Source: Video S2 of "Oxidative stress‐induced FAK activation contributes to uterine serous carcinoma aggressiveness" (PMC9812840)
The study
The authors compare tyrosine kinase activity in two types of endometrial cancer, then use cultured cells, spheroids and mouse xenografts to test what focal adhesion kinase (FAK) and oxidative stress do in uterine serous carcinoma.

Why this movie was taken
It is a representative single-cell tracking movie of ARK-1 cells, a human uterine serous carcinoma line, treated with 5 µM defactinib, a FAK inhibitor. Companion movies show control cells and cells given another FAK inhibitor. Cells were seeded sparsely in a 96-well plate so that individuals could be followed, and treated about 24 h later. It is a single greyscale transmitted-light panel, with no fluorescent marker. A 20× objective was used. The methods give one image every 20 min for 20 h, but the file has 73 frames, which would be about 24 h at that interval, so the exact duration is unsure. No clock or scale bar is visible in the first and last frames. The movie's identity rests on the supplied caption.

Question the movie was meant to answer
How do individual ARK-1 cells move, how far and how fast, in the presence of defactinib?

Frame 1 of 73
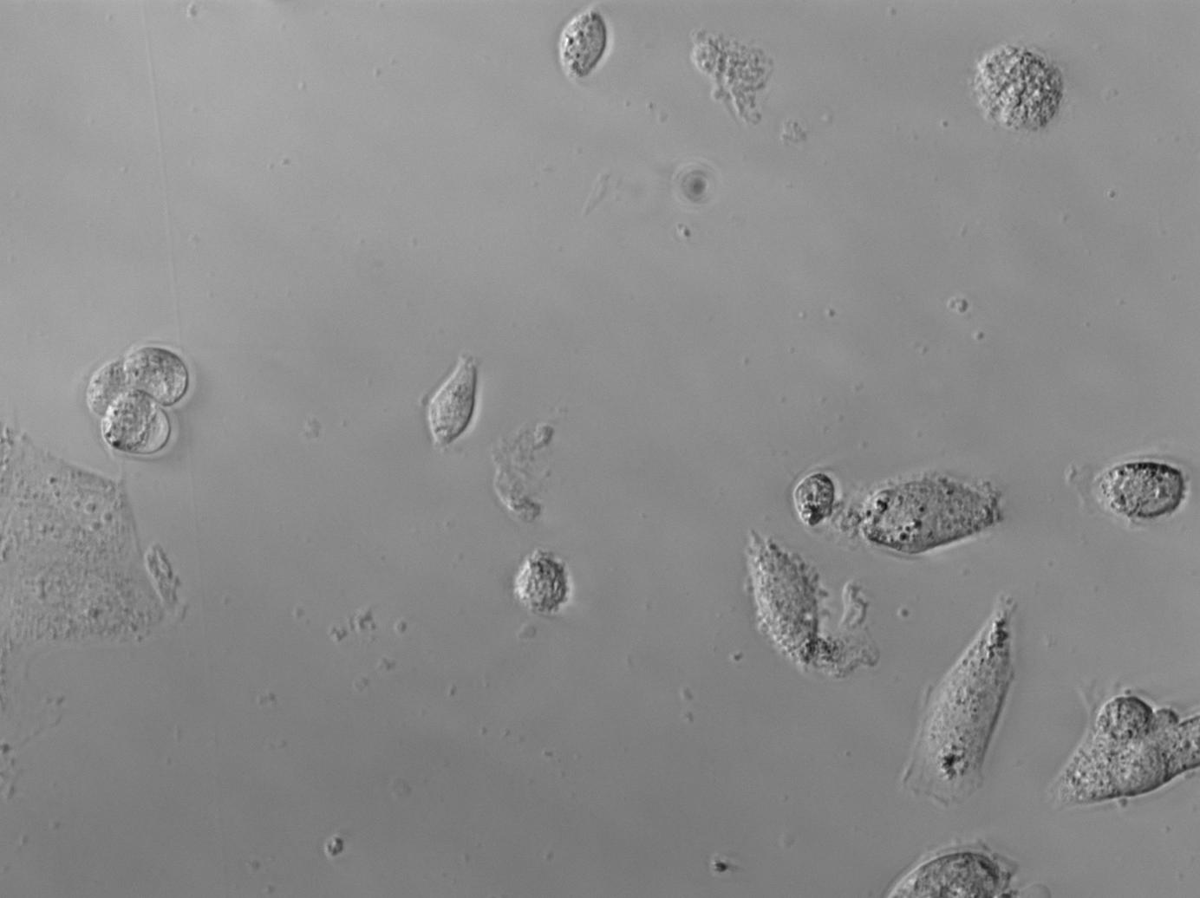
These are ARK-1 uterine serous carcinoma cells, seeded sparsely so that most crawl alone on the plastic. A crawling cell pushes out a thin actin-driven lamella, grips the substrate through integrin adhesions, pulls its body forward with actomyosin and releases its rear. FAK, a kinase recruited to those adhesions, is known from other cells to signal with Src through paxillin and Rho-family GTPases, promoting adhesion turnover. Defactinib blocks its kinase activity, so adhesions may form but recycle poorly, and the cells may spread less, hold their tails or travel less far. The tracks will test the travel; adhesions and FAK activity are not labelled here.

The population starts out very mixed. One elongated cell already has a front-rear shape, with a thin, broad lamella at one end and a narrow, granule-filled end that is probably its tail. A broad, very flat patch at the field's edge is firmly spread and may hold more than one cell, whereas smaller spindle and oval cells have little lamella. A round body sits on the flank of another broad cell. Three smooth, round cells cluster together, weakly spread or perhaps recently divided. A coarsely granular sphere and ragged fragments look like dying cells and remnants; present at the outset, they cannot simply be credited to the drug. Shape alone does not yet show who is moving.

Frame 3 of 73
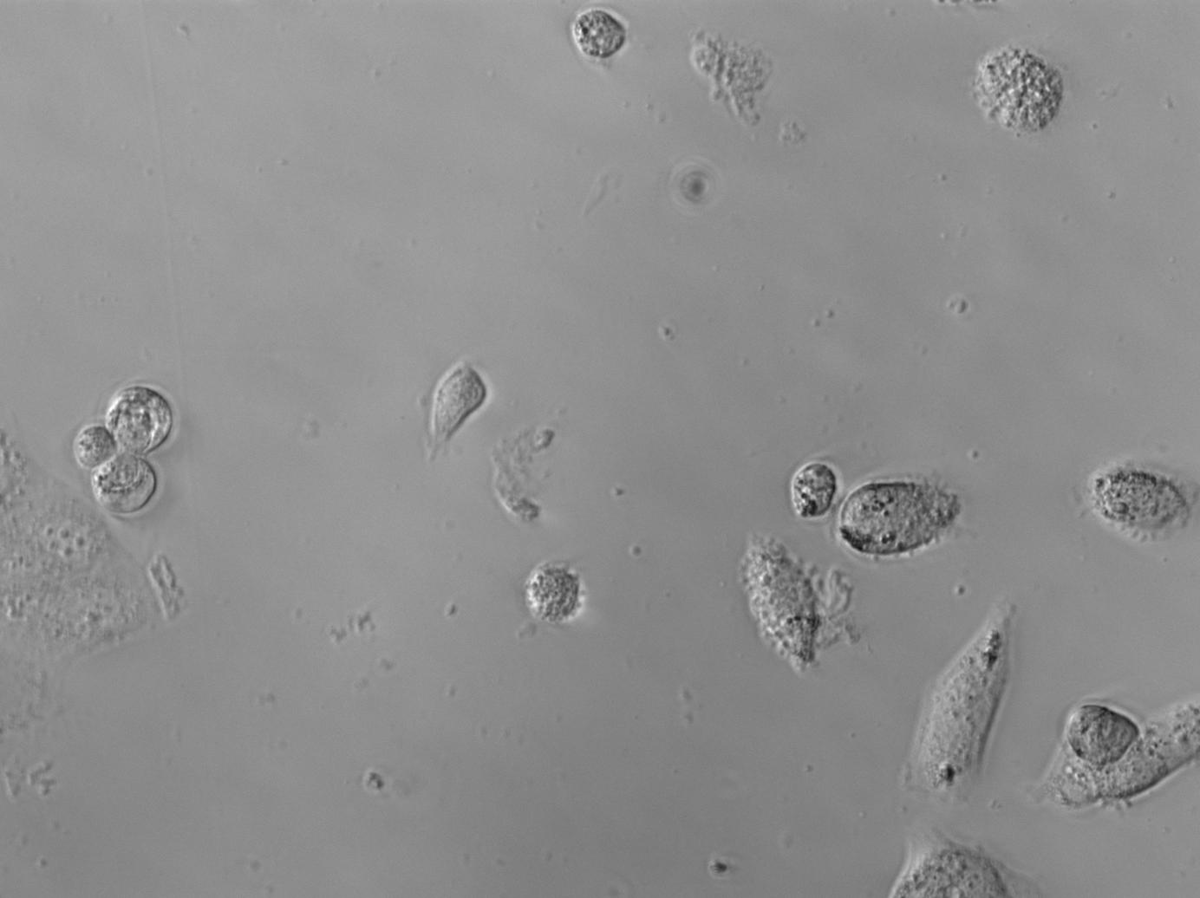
Several cells are changing their grip on the substrate without going far. The oval cell beside the small round one draws in both ragged ends and becomes a compact ellipse, and the spindle at the top edge rounds up, as expected when actomyosin tension outpulls adhesions. The small central spindle also shortens, then puts out a point at the opposite end: it swaps polarity but hardly changes place. Adhesions here can therefore still release and protrusions still form. Meanwhile the elongated lamella-bearing cell stays put, so its polarized shape is not yet producing travel.

The flat patch pulls back its upper corner, leaving a sloping margin. A straight boundary between two granular territories, clearest in frame 2, shows that it is probably at least two flat cells side by side. The round body on the other broad cell becomes more sharply outlined and indents its flank. The three round cells shift as a group toward the patch and rearrange; being so weakly spread, they may be rolling or drifting rather than crawling, which could mislead a track. The coarse granular sphere stays fixed, consistent with a dead cell. None of this can yet be assigned to defactinib.

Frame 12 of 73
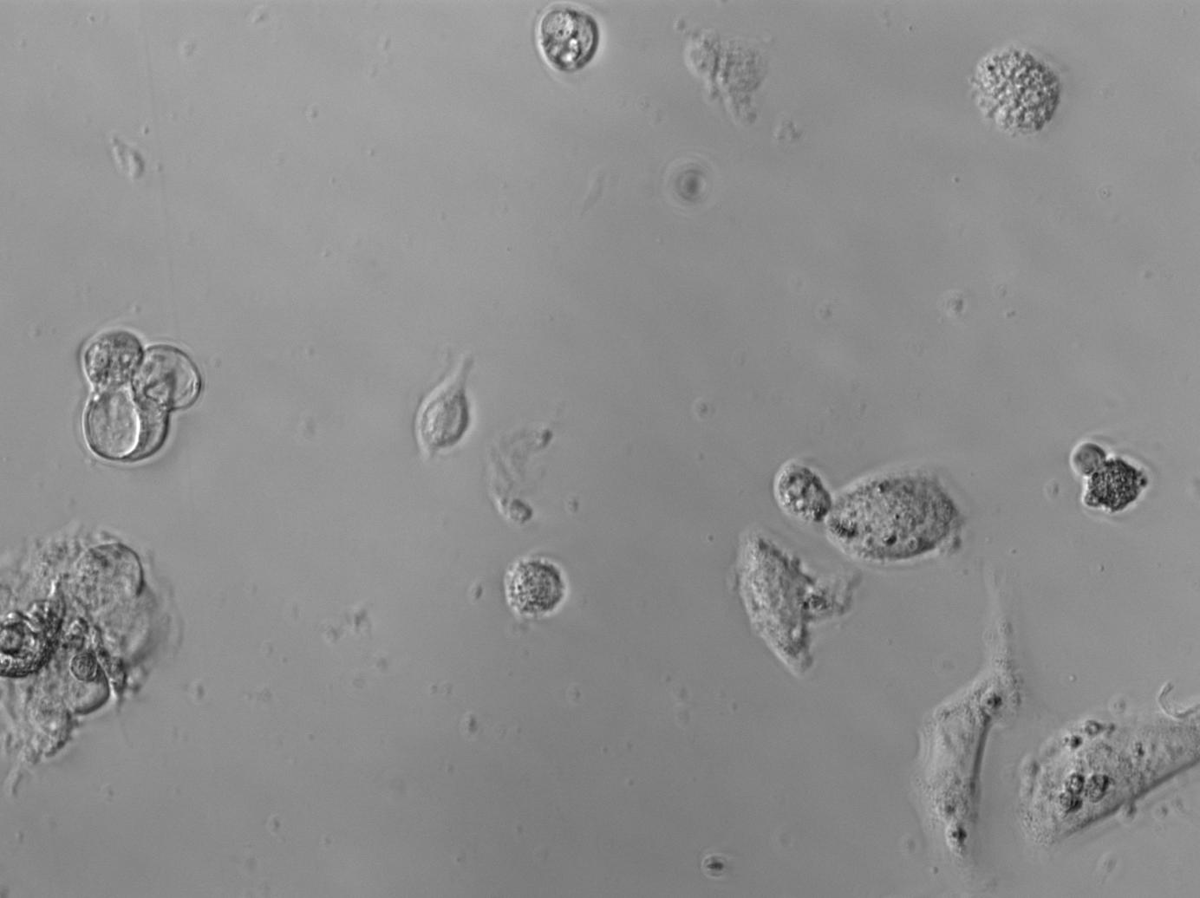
Cell death now probably competes with migration. The round body on the broad cell turns dark and vacuolated at frame 4 and breaks up by frame 6; its dark pieces then lie inside a rounded outline on the broad cell, which stays spread and keeps them to frame 12. A dying neighbour being engulfed would fit, though pieces lying on top could look alike. Later the oval cell nearby rounds, darkens and shrivels with a bulging bleb, resembling apoptosis, though no death marker confirms it.

The flat patch loses its spread form between frames 5 and 7. It domes up beside a dark granular seam and keeps a frayed margin, while a dense dark body comes into view from beyond the field. Contraction of several attached cells, with at least one dying, is likelier than collapse of one.

The clustered round cells swell around clear compartments, squeezing cytoplasm into crescents. Giant blebs or vacuoles, and probably stress, now fit better than my suggestion of recent division. The elongated cell pulls in its narrow end, then regrows a long process there while its body shifts modestly the other way. The small spindle keeps reversing its point with little net travel, so protrusion persists without sustained direction. Only controls can show whether defactinib contributes.

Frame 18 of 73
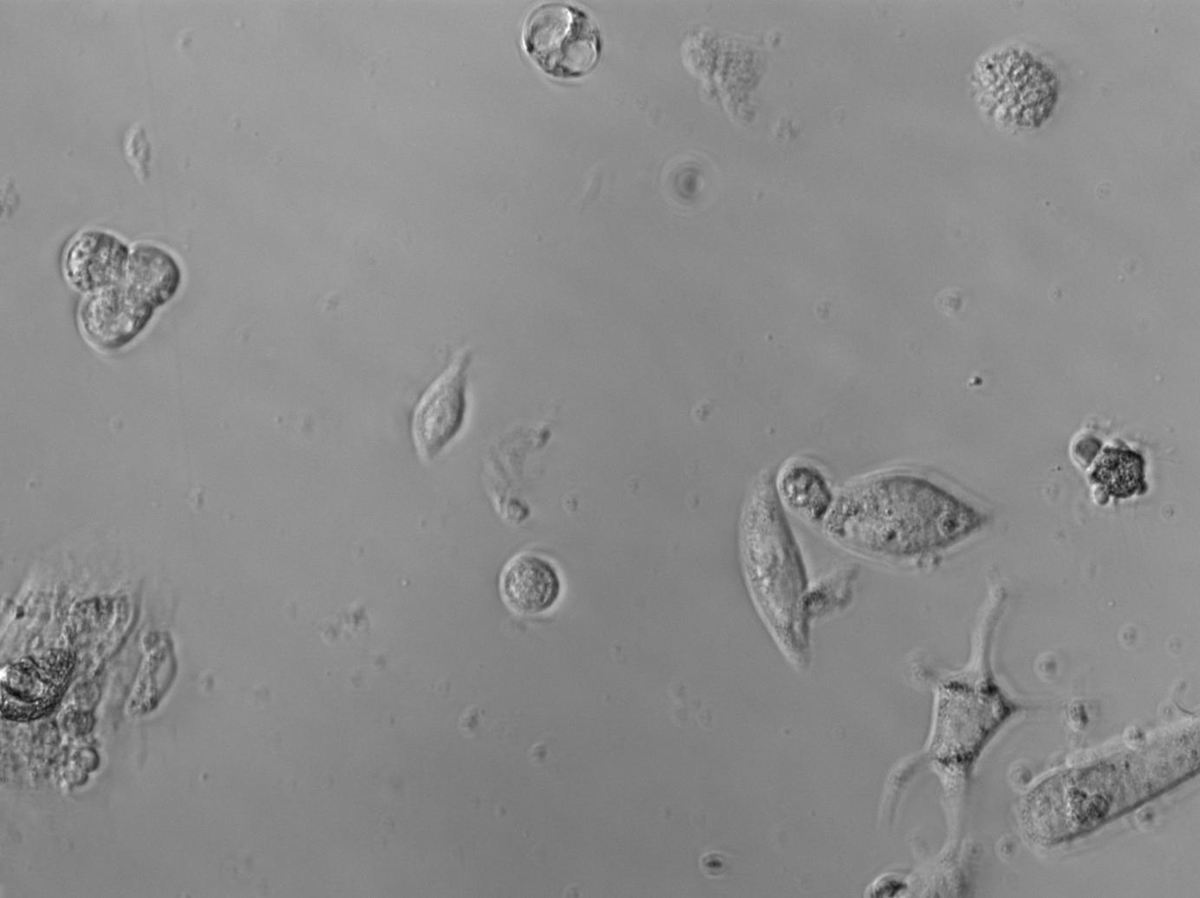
The elongated cell contracts without letting go. Its lamella collapses within about two frames into a taut, angular body held by thin arms, including a sideways spike and later a curved lower strand. Its body shifts only slightly, as expected if actomyosin pulls against adhesions that release slowly. FAK inhibition could cause that, but ordinary tail retention could too. From frame 15 another spread cell with a dark cap enters at the end of its lower arm. Its large neighbour narrows into a rod edged with small blisters, still holding the dark pieces of the broken-up body. The ragged cell beside the small round one instead smooths into a long spindle reaching it, and the small central spindle stays nearly in place.

The three round cells lose most of their clear compartments while the cluster turns and moves well away from the contracted patch. Such reversibility suggests living cells with transient blebs or vacuoles; the isolated round cell at the top edge swells similarly, its diameter up by about a fifth since the early frames. In the patch the blisters flatten, the dark core shifts, a sliver separates and a thin margin spreads again, so it contains surviving cells around a probably dying one. The shrivelled cell remains fixed, still consistent with death.

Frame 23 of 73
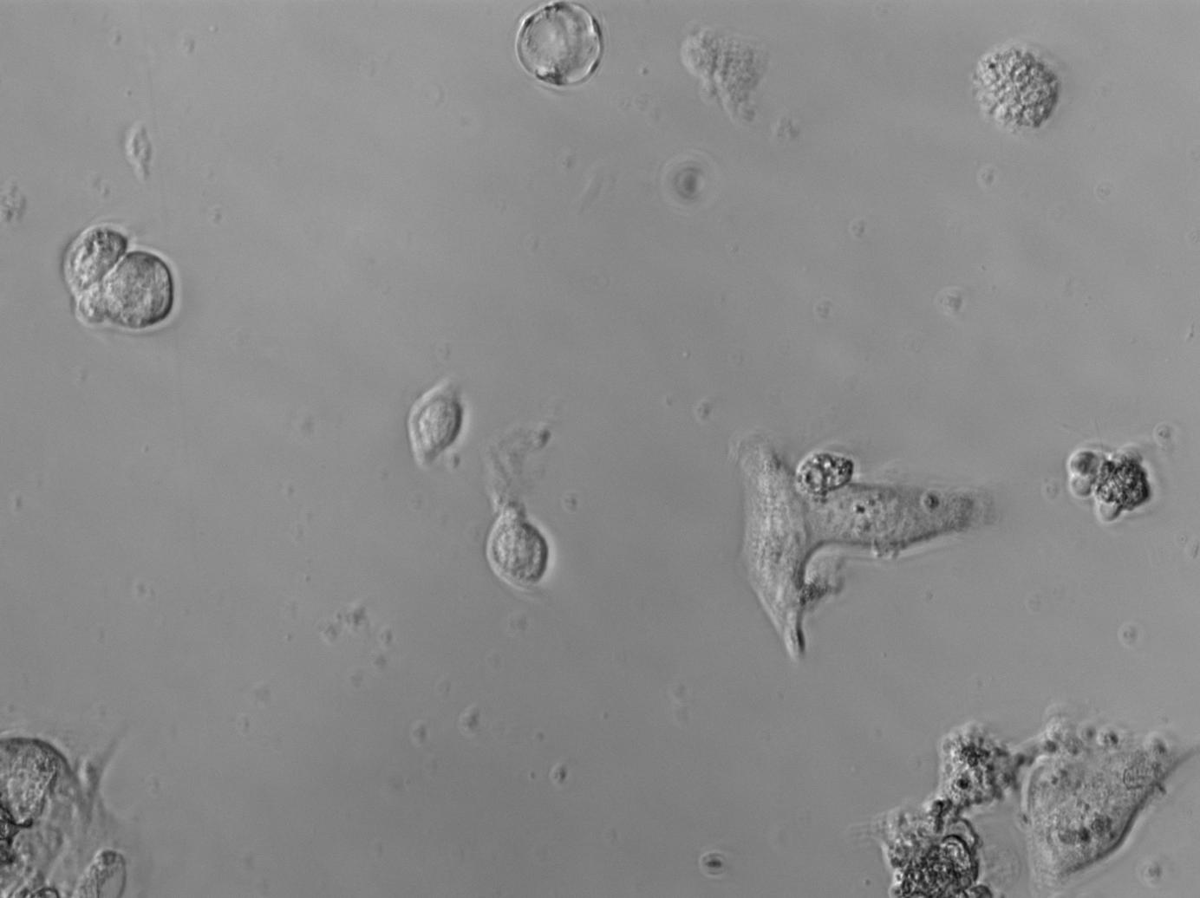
Cell contacts and contraction now reshape the population, and the strongest travel belongs to the contracted patch. It moves steadily along the field's edge with its sliver alongside, reshaping a thin margin and drawn-out points on the way, so living cells are carrying it. Adhesion release and sustained movement are therefore still possible in defactinib.

Two touching cells then collapse in turn. The dark-capped cell at the end of the angular cell's lower arm becomes a coarse dark mass by frame 22. The angular cell holds its long arm until frame 21, withdraws it at frame 22 and by frame 23 is a dark, blistered, granular body, joined by a strand to its rod-shaped neighbour. Sudden adhesion loss with cortical blebbing, perhaps dying, would fit both. The neighbour flattens into a broad sheet.

The spindle beside the small round cell spreads a lamella and meets the neighbouring oval cell, which elongates; the small cell rides up on them. The central round cell becomes pear-shaped at frame 21 and extends to a remnant, probably gripping it. The trio now shows one large body with smaller lobes: overlap, engulfment, fusion or bleb resorption are all possible.

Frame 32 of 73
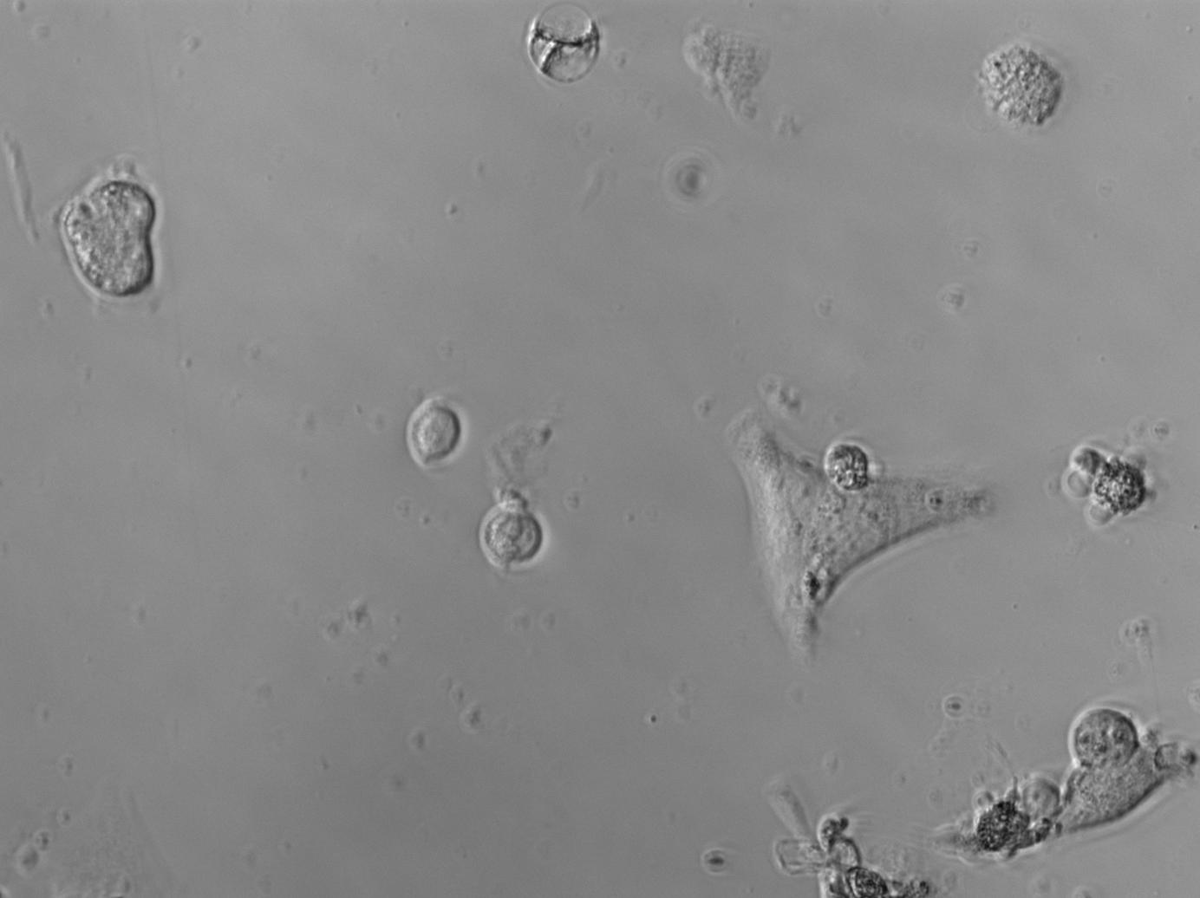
Spreading and retraction now happen side by side. The spindle and its oval neighbour fill the gap between them by frame 27 and become one triangular sheet, whose concave margins suggest actomyosin tension between anchored corners. Its corners barely move, so spreading gains area without travel; close overlap or fusion could both hide the boundary. The ragged tag on the spindle's flank is drawn in over frames 25 to 27 as a dark granular cluster, engulfed or carried on the surface. The small granular cell rounds up on the sheet's edge.

The angular cell's dark body stays blistered and never respreads. It keeps thin spikes and its strand to the broad cell, which shortens as the two draw together, so towing explains its shift and death remains possible. From frame 29 the broad cell shows rounded compartments, and the one with dark pieces bulges out as a sphere by frame 32 while the sheet narrows. A cell-in-cell body or giant vacuole is likelier than a simple bleb.

The top round cell loses its clear spaces between frames 23 and 24, shrinking about 15% in diameter, then rebuilds them by frame 29: its swelling is reversible. The trio alternates between one body and three lobes. The central spindle loses its points and stays put, whereas the edge mass thins and largely leaves view, which will cut its track short.

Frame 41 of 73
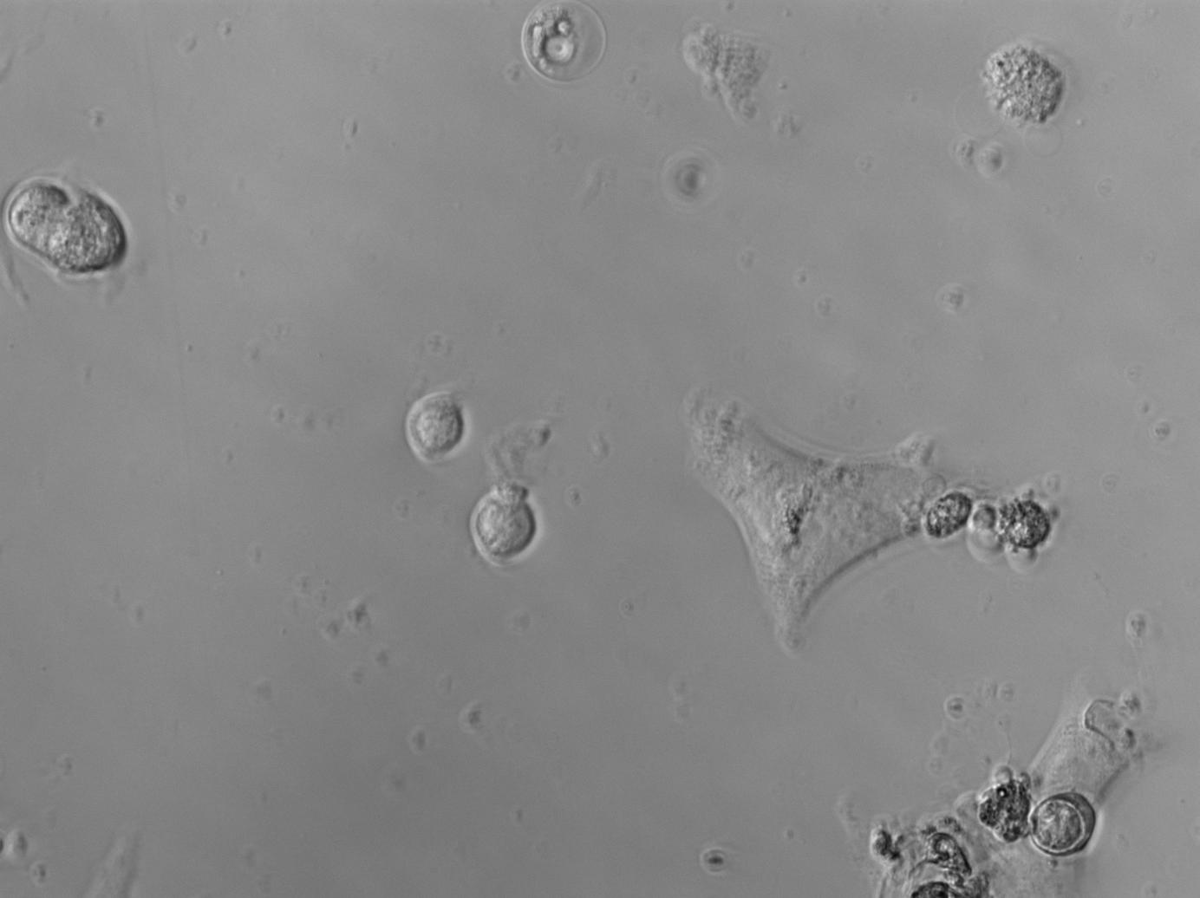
The triangular sheet remodels its corners in turn, and its pull reaches its neighbours. One corner extends outward first, by about frame 37; the opposite arm shortens later, mostly after frame 39, while the sheet as a whole stays nearly in place. As the arm shortens, the shrivelled cell, fixed until then, jumps toward it, probably towed by an attachment too thin to see, so its displacement should not count as migration. The small granular cell crosses the sheet to the retracting tip, where it sits close to the shrivelled one; it probably rides on top, though brief internalisation is possible. The dark granules taken in at the sheet's notch move inward, as cargo engulfed or carried on retrograde flow would.

On the broad cell, the sphere shows a second boundary inside it by frame 34, which grows until an inner sphere fills most of the outer one by frame 38, and it travels along the sheet toward the dark body. This nested form further favours a cell-in-cell structure or a large vacuole.

The top round cell's cytoplasmic struts rearrange, then disappear by frame 40, leaving a pale sphere with small vesicles, so its compartments probably merged. The trio keeps turning and changing lobes as it drifts outward, while the two central round cells hardly travel.

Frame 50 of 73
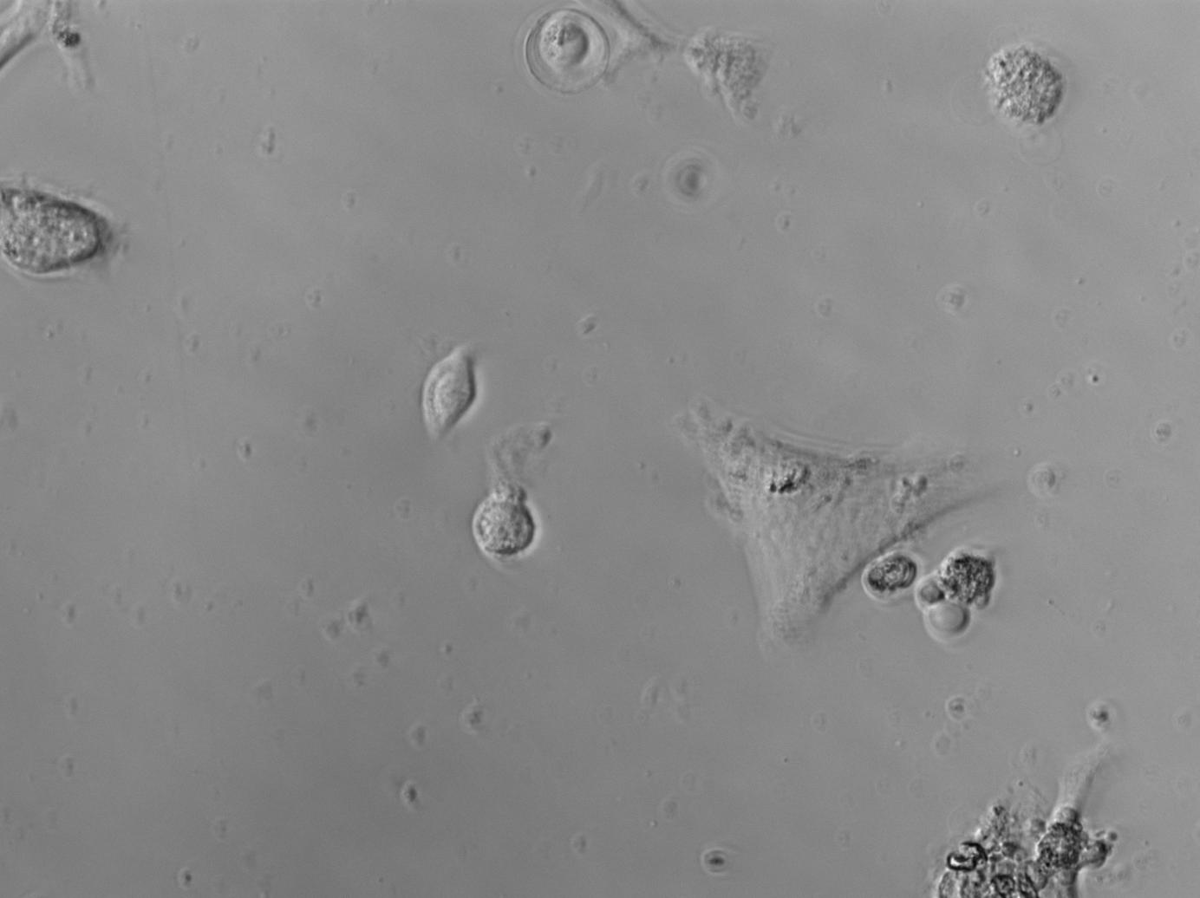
The triangular sheet reverses its retraction: the arm it had been shortening re-extends as a thin, pointed lamella, mostly after frame 47, while the other corners hold. Adhesion and protrusion still renew under defactinib, but again with little net travel. The small granular cell slips off into the sheet's concave margin by frame 44, its outline intact, which favours riding over internalisation. The shrivelled cell is carried onto the arm, then swings off beside it with its blebs turned around, consistent with passive cargo.

The upper central round cell stays round through frame 45, then extends a process and becomes a spindle by frame 50, so rounding was reversible and not death.

The broad cell carries its nested sphere out of view by about frame 44 and narrows to a strand by frame 46, then spreads a thin sheet again at frame 48 before drawing in, so it is alive and still cycling. The dark bodies gather into a frothy heap around its base, probably moved along by it; whether they survive is unclear. The trio, now one ovoid with a frayed margin, is leaving the field. A thin process appears beside the top sphere from frame 49, perhaps from a cell entering there.

